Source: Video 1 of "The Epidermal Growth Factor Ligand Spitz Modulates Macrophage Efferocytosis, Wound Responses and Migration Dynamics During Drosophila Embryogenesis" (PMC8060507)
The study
The authors make macrophages in living Drosophila embryos express activated forms of Spitz, which need no Rhomboid cleavage, and test what this does to macrophage behaviour.

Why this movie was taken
To follow unwounded "random migration" of macrophages on the ventral midline at stage 15. Macrophages carry GFP (Srp-GAL4 and Crq-GAL4 driving UAS-GFP), shown in grey. Columns, left to right: control; macrophage-specific sSpitzCS, a variant lacking the palmitoyl group that normally restricts diffusion; macrophage-specific Spitzsec. Top row: images alone; bottom row: the same movies with manual tracks, where coloured dots mark tracked cells and lines their paths; the colours are only track labels. Each frame is a maximum projection of a spinning disk z-stack (about 20 µm deep, 1 µm steps), one every 2 min for 1 h; printed clock 0 to 60 min. Scale bar 10 µm (the supplement prints "mm", apparently a symbol error).

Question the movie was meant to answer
Do the movement and appearance of macrophages differ between control embryos and those expressing either Spitz variant?

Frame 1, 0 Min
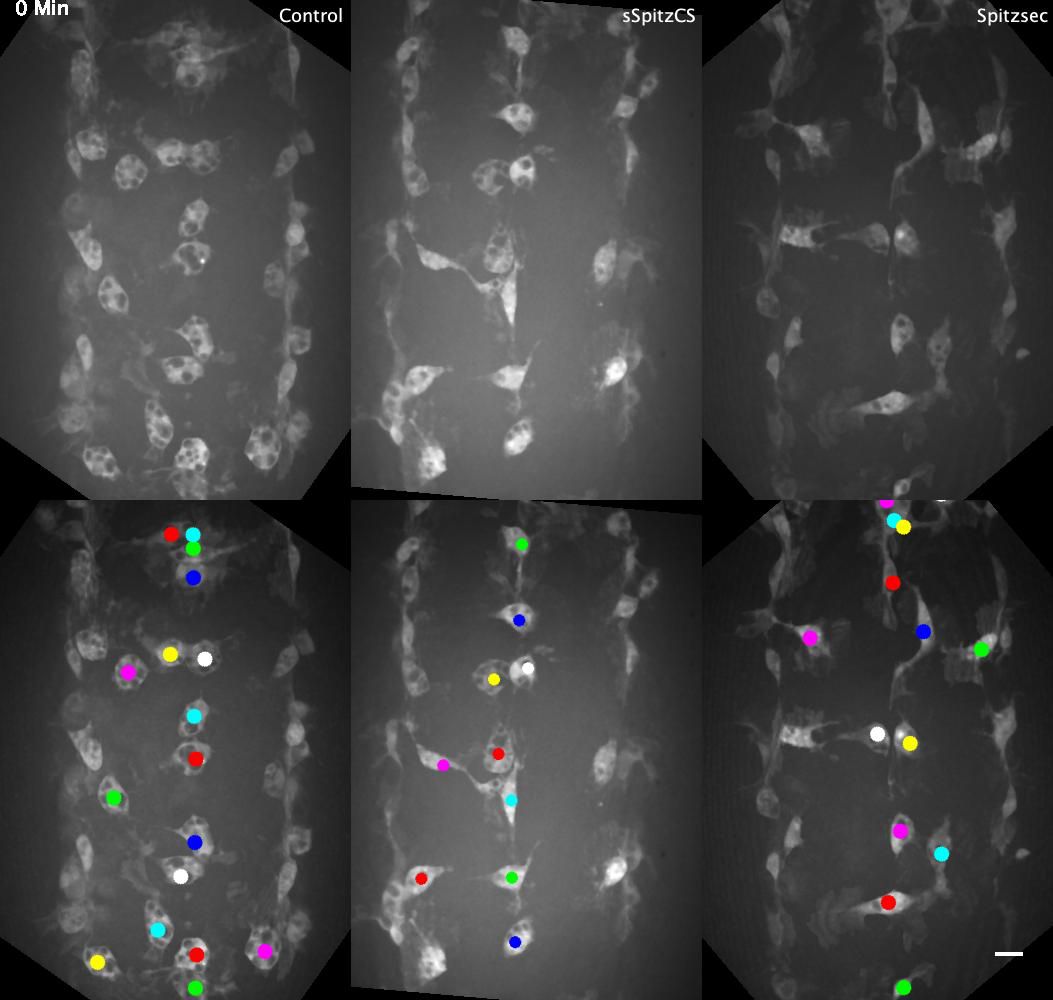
Embryonic macrophages (hemocytes) are patrolling the thin, fluid-filled space between the ventral epidermis and the nerve cord. From other work, they arise in the head, migrate along the midline and by this stage have spread sideways, crawling on actin-rich lamellipodia, repelling one another on contact and engulfing apoptotic cells. In all three embryos they occupy this expected layout, a midline row flanked by two lateral lines with some cells in between, so neither Spitz variant has prevented developmental dispersal.

Spitz is an EGF receptor ligand normally released by Rhomboid cleavage. Here the macrophages make forms that bypass that step, and sSpitzCS, lacking palmitate, should also spread further. The test is whether macrophages surrounded by their own active ligand still wander normally; the signal could act on them directly or through neighbouring tissue.

At the start, control macrophages are mostly plump and packed with round, GFP-excluding vacuoles, probably phagosomes holding apoptotic corpses. Some sSpitzCS cells are similarly vacuolated, but others are spindle-shaped and joined by thin processes. Spitzsec cells look leaner, with fewer obvious vacuoles, long tails and some broad, ruffled lamellae. That hints at altered polarity or corpse load, but each condition is one embryo, and a single time point says nothing yet about speed.

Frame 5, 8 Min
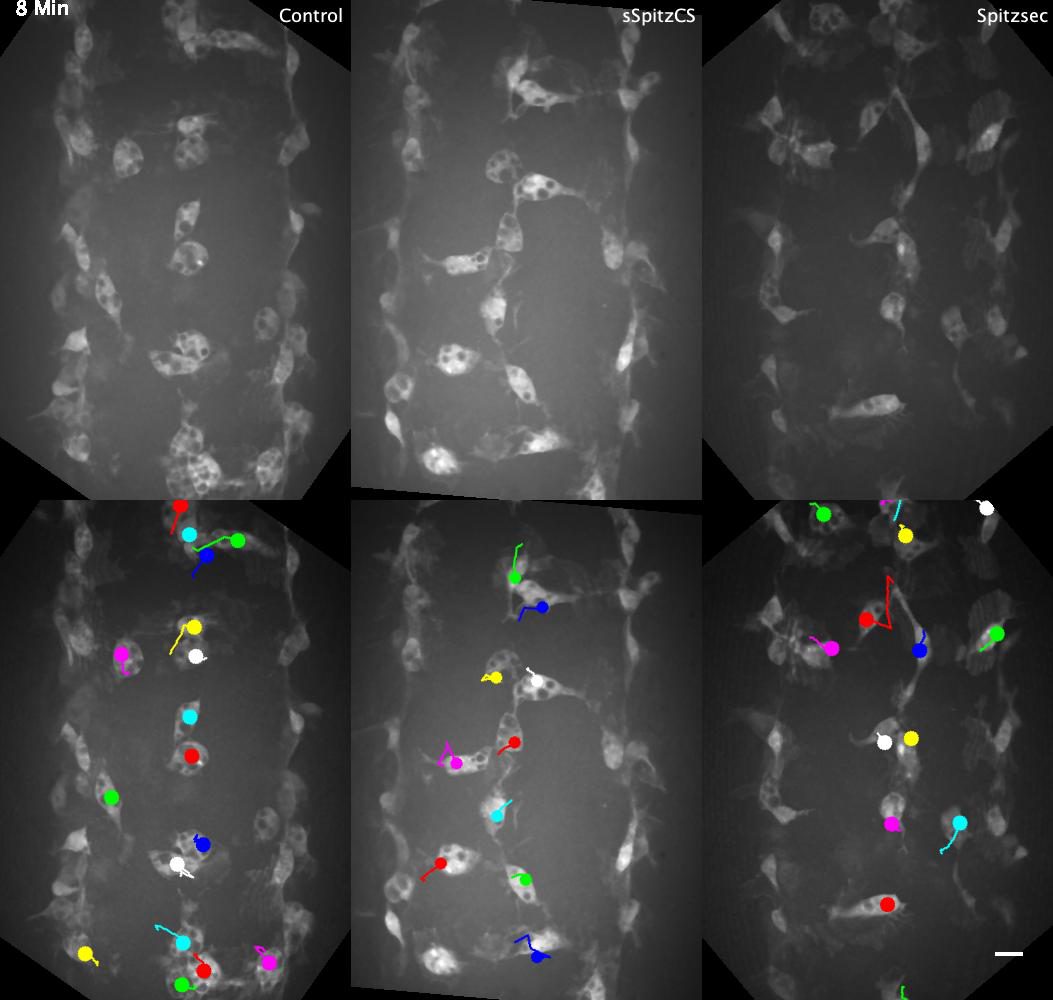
Macrophages in all three embryos are crawling and reshaping within minutes, so active Spitz has not immobilised them, and eight minutes shows no clear difference in speed.

In the control, several mid-midline cells barely leave their places, while a cell at one end of the midline stretches sideways and travels roughly 15 µm. At the other end, vacuolated cells gather into a cluster.

With sSpitzCS, a midline cell sends a long process toward the lateral line, probably protrusion-led polarisation, while a spindle-shaped neighbour shortens into a plumper cell. A cell from the lateral side moves inward and now shows several vacuoles. Spindle shapes here are therefore partly passing phases of crawling, and vacuole load looks close to control.

Spitzsec cells vary too: one runs along the midline and then turns sideways, another advances with a thin tail trailing behind it, and a broad, sideways-stretched cell near one end of the midline hardly moves. Their vacuoles still look fewer overall, though some cells clearly contain them.

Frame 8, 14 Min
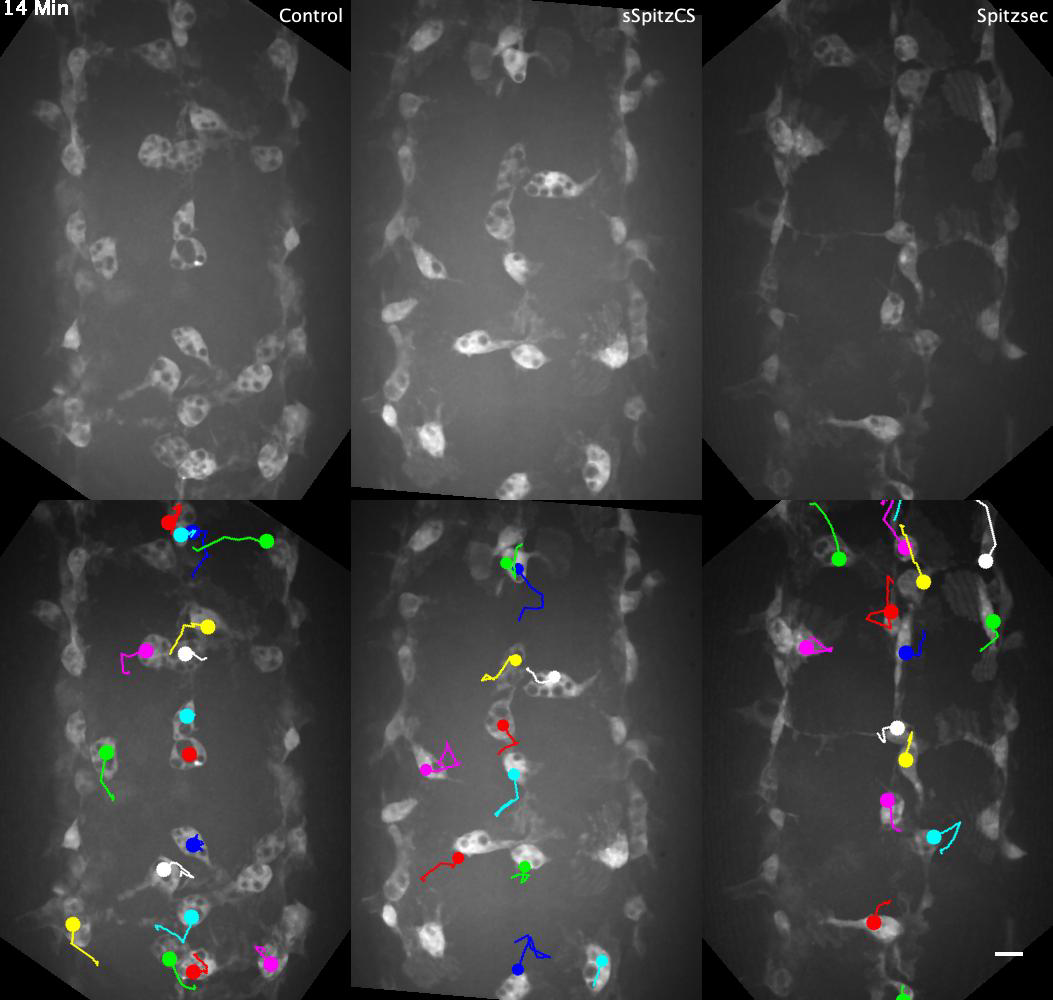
Macrophages in all three embryos keep alternating between contact, separation and reorientation, so activated Spitz has not stopped ordinary wandering.

In the control, two touching midline cells part, one sending a process toward the lateral line. This fits contact repulsion, though chance separation would look the same. Elsewhere a vacuolated cell crawls inward to meet midline neighbours. Two others stay almost in place but their edges come to touch, and one of these now holds a single large vacuole, perhaps from phagosome fusion.

With sSpitzCS, the cell that had reached sideways moves outward and loses contact with its midline neighbours, supporting protrusion-led movement. Another turns back from the midline, while a vacuolated cell crosses inward until its process meets a midline cell.

Spitzsec cells form a thin, stretched midline chain, with fine processes now bridging toward both lateral lines. Several travel as far as mobile control cells, so leanness does not mean immobility.

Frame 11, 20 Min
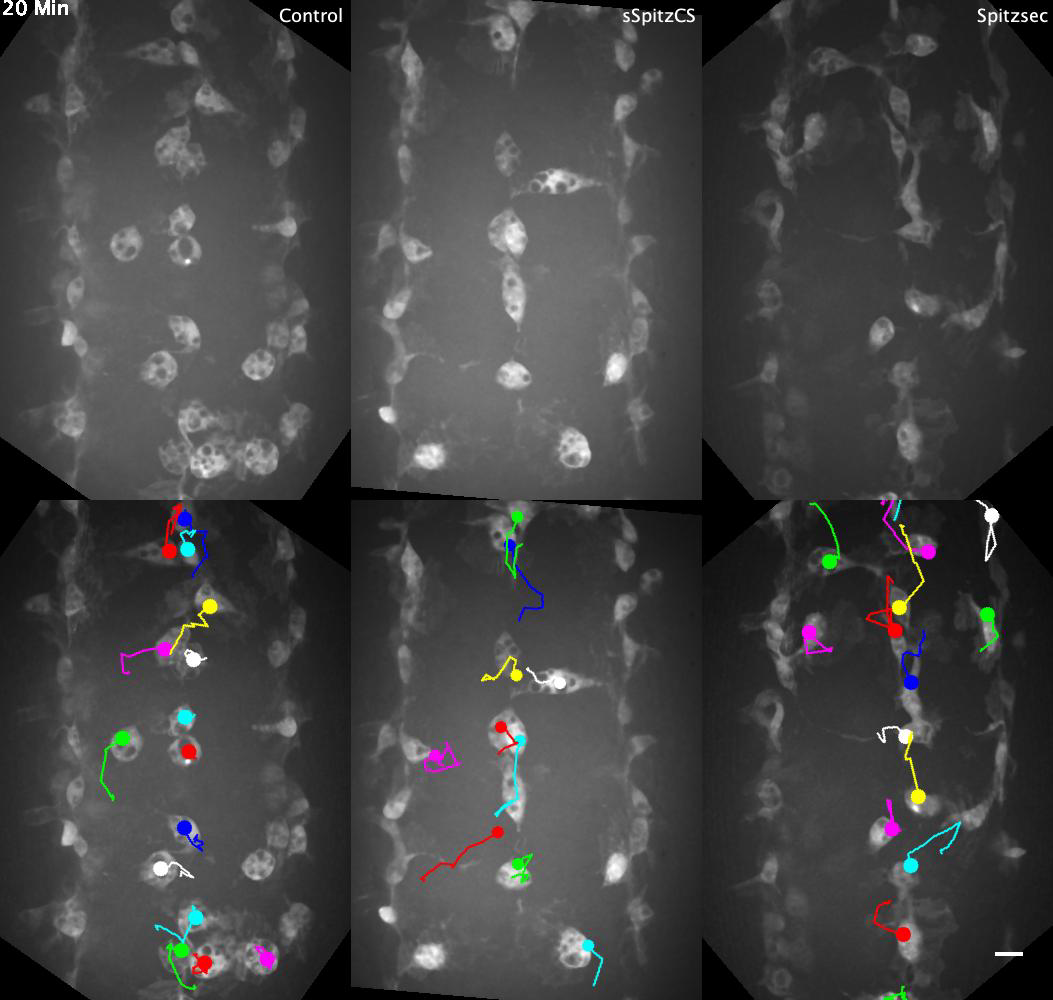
Macrophages are still running short cycles of reaching, touching and turning, and activated Spitz leaves these intact. A vacuolated control cell stretches to a midline neighbour, touches it, then withdraws and rounds up within minutes, a good fit to contact repulsion. The control pair that had just met stays in contact, so contact does not always repel.

With sSpitzCS, the cell that had crossed inward reaches the midline, touches its neighbour, turns and leaves along the midline, leaving a thin strand behind. A lateral-line cell extends inward, then pulls back.

In Spitzsec, both side bridges part midway by 16–18 min: the processes from the lateral cells shorten, and only a fine strand still lies toward one side. The chain also opens a gap, so these links were transient. A sideways-stretched cell draws in its tail and realigns with the midline.

Several cells expressing either variant moved roughly 11–17 µm in six minutes, against about 10 µm or less for every control cell tracked through the interval. That hints at faster movement, but two control tracks have ended, one belonging to a fast cell that joined the lateral line.

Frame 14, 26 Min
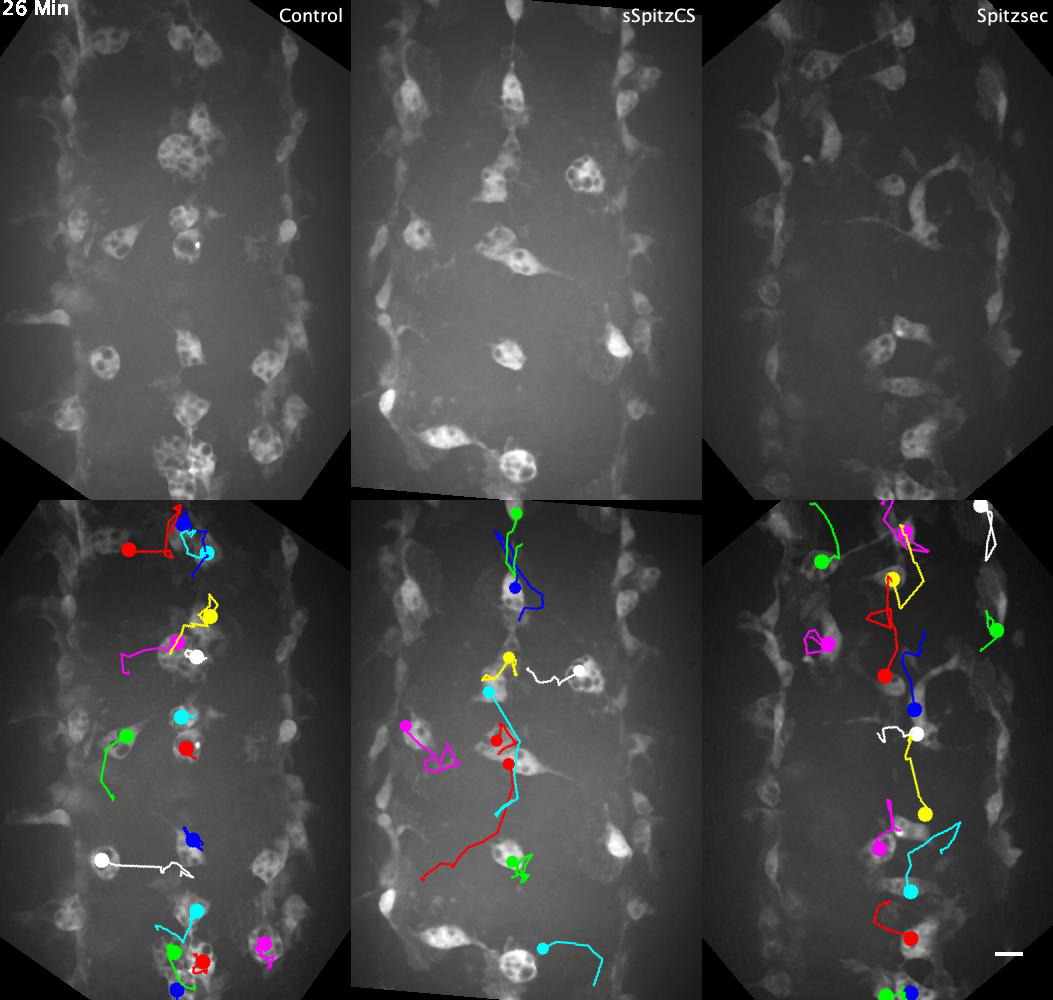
Macrophages are switching between pausing and running in all three embryos, so bouts of speed are not unique to the Spitz variants. In the control, a vacuolated cell that had hardly moved crosses about 20 µm toward the lateral line, mostly within two minutes, and another leaves the midline almost as far. Control cells can therefore match the variants' fastest runs, although the midline pair, including the cell with the large vacuole, stays put.

In sSpitzCS, overlapping midline cells separate: one moves toward its neighbour, while the recent arrival turns a thin process sideways. A heavily vacuolated cell travels about 20 µm inward and is met by a process from a stretching cell. The outward-reaching cell loses its spindle form and rounds up, so corpse load does not dictate motility.

In Spitzsec, the midline chain breaks up and one cell rounds. Another curves an arm toward one lateral line until it meets a process there, and keeps a fine strand stretched toward the other, although by 26 min that strand stops short of the lateral cells. A thin process can therefore outlast the contact it once made.

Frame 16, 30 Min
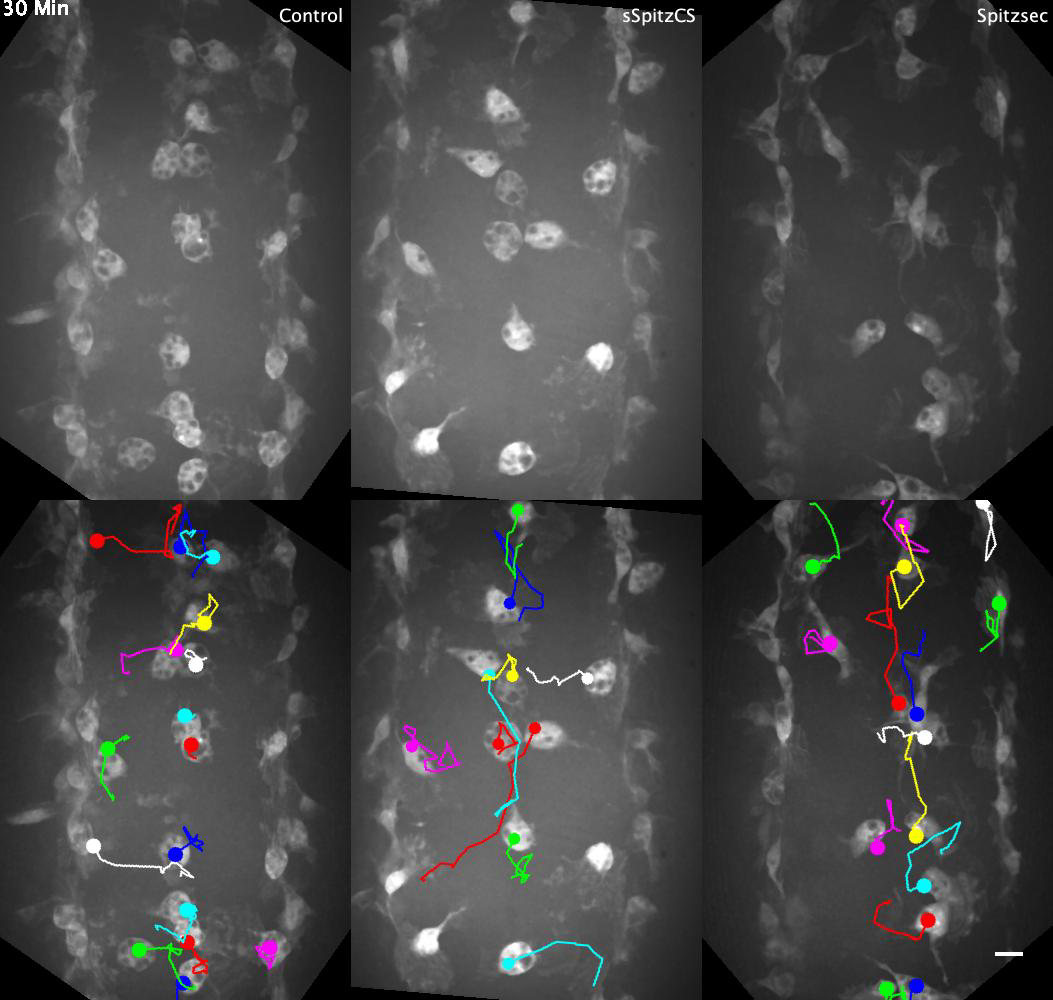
Macrophages are mostly separating and repolarising after contact, in all three embryos. In the control, a vacuolated cell leaves the end cluster and travels about 13 µm sideways, mostly in the first two minutes, while its former neighbours fall into line. The midline pair instead draws together and overlaps, and last interval's fast cell has settled on the lateral line.

With sSpitzCS, both overlapping midline pairs come apart. Each leaves a rounded, vacuolated cell beside a spindle-shaped partner whose process points away from it. The cell that had reached the heavily vacuolated incomer loses contact within two minutes, then rounds up with a thin process redirected, while the incomer barely moves. These fit contact repulsion, probably through cytoskeletal collapse and regrowth, which GFP cannot show directly.

In Spitzsec, the curved arm retracts and its opposite strand shortens as the rounded cell moves in, forming a compact, many-armed group. Farther along, one pair parts and another meets. No condition is clearly faster here.

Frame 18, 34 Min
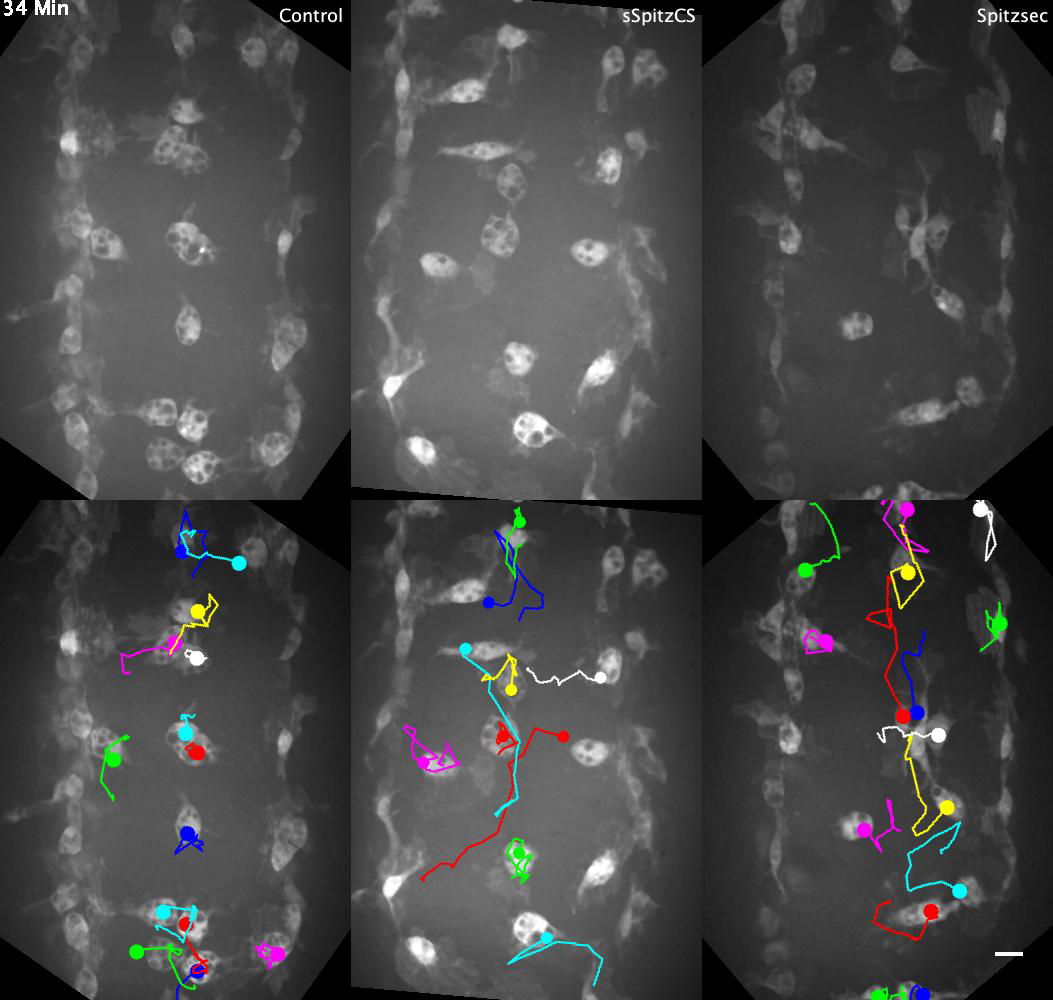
Recently separated macrophages are now running away from one another, so contact repulsion is probably producing real displacement as well as shape change. With sSpitzCS, one midline cell travels about 17 µm from a partner that stays put. Another pair's spindle-shaped member stretches further toward the lateral line, and a round, vacuolated cell elongates within two minutes and moves sideways, probably by rebuilding a leading edge. Others do the reverse, withdrawing their processes and rounding up.

Control cells do much the same: a touching pair parts, one member moving about 12 µm sideways. The cell that had left the end cluster comes back, so its departure was a brief excursion, while the midline pair still does not separate.

In Spitzsec, the many-armed group holds together, and a cell from farther along the midline moves about 13 µm to meet one of its processes, making a new link. Another cell draws in its tail and stretches sideways. Strong bursts occur in every embryo, but the typical tracked sSpitzCS cell moves about 8 µm in these four minutes against about 4 µm in the other two. Eight tracked cells in one embryo make that only a hint.

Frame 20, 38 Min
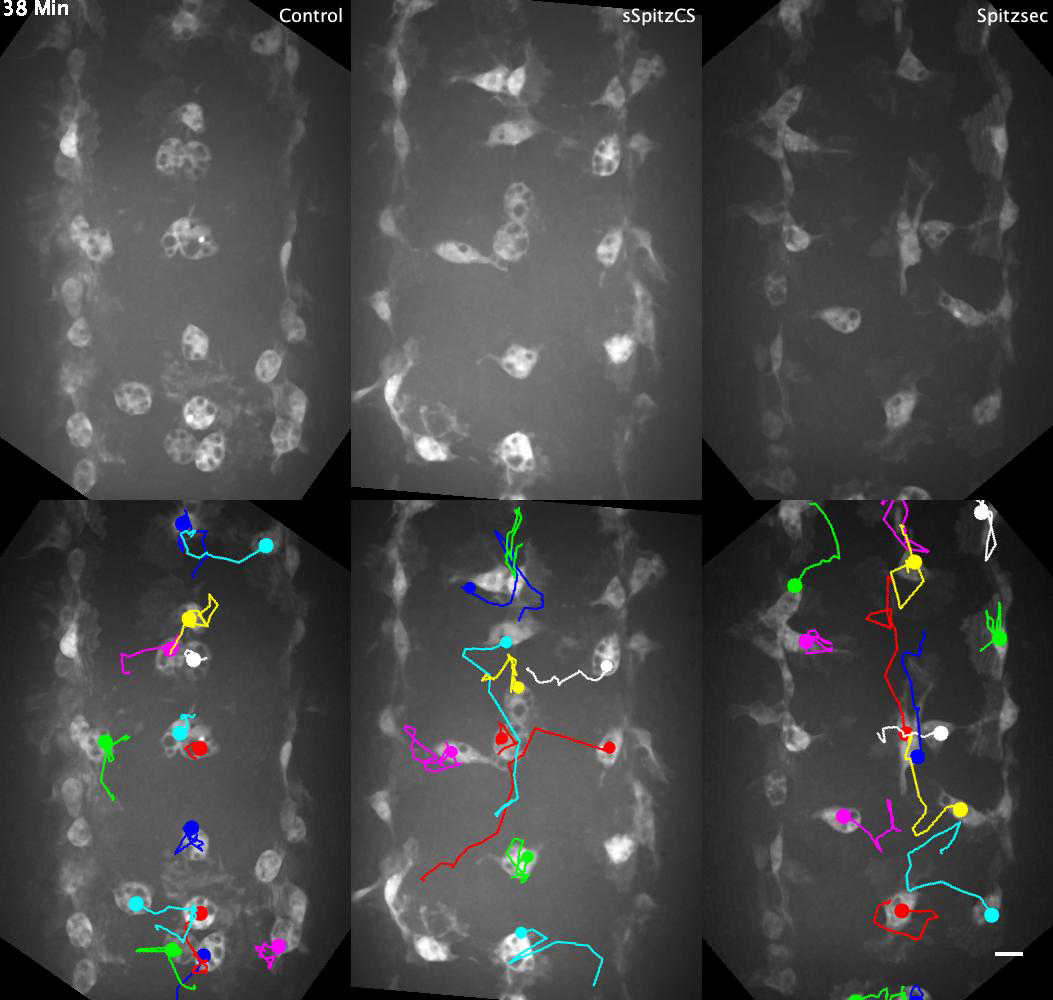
Macrophages are meeting, letting go and reversing direction within minutes in all three embryos. The clearest cycle is with sSpitzCS: by 36 min a midline cell has reached a broad process to a laterally placed cell. By 38 min the link is gone, the lateral cell has drawn in its tail and moved off, and the midline cell carries a thin process on its opposite side. Contact repulsion fits well, probably through collapse of the touching front and regrowth elsewhere. Elsewhere, cells do the reverse: two outward-pointing spindle cells turn back about 11 µm to the midline, and another stretches out to make a fresh contact.

In the control, a vacuolated cell leaves the end cluster by roughly 10 µm, and a lateral-line cell comes inward, yet the persistent midline pair stays joined.

In Spitzsec, last interval's new link breaks and that cell stretches sideways toward the lateral line. The midline group keeps its place, while one of its members reaches the lateral line with a thin process by 36 min and still holds it at 38. A separate pair parts. Speeds still overlap.

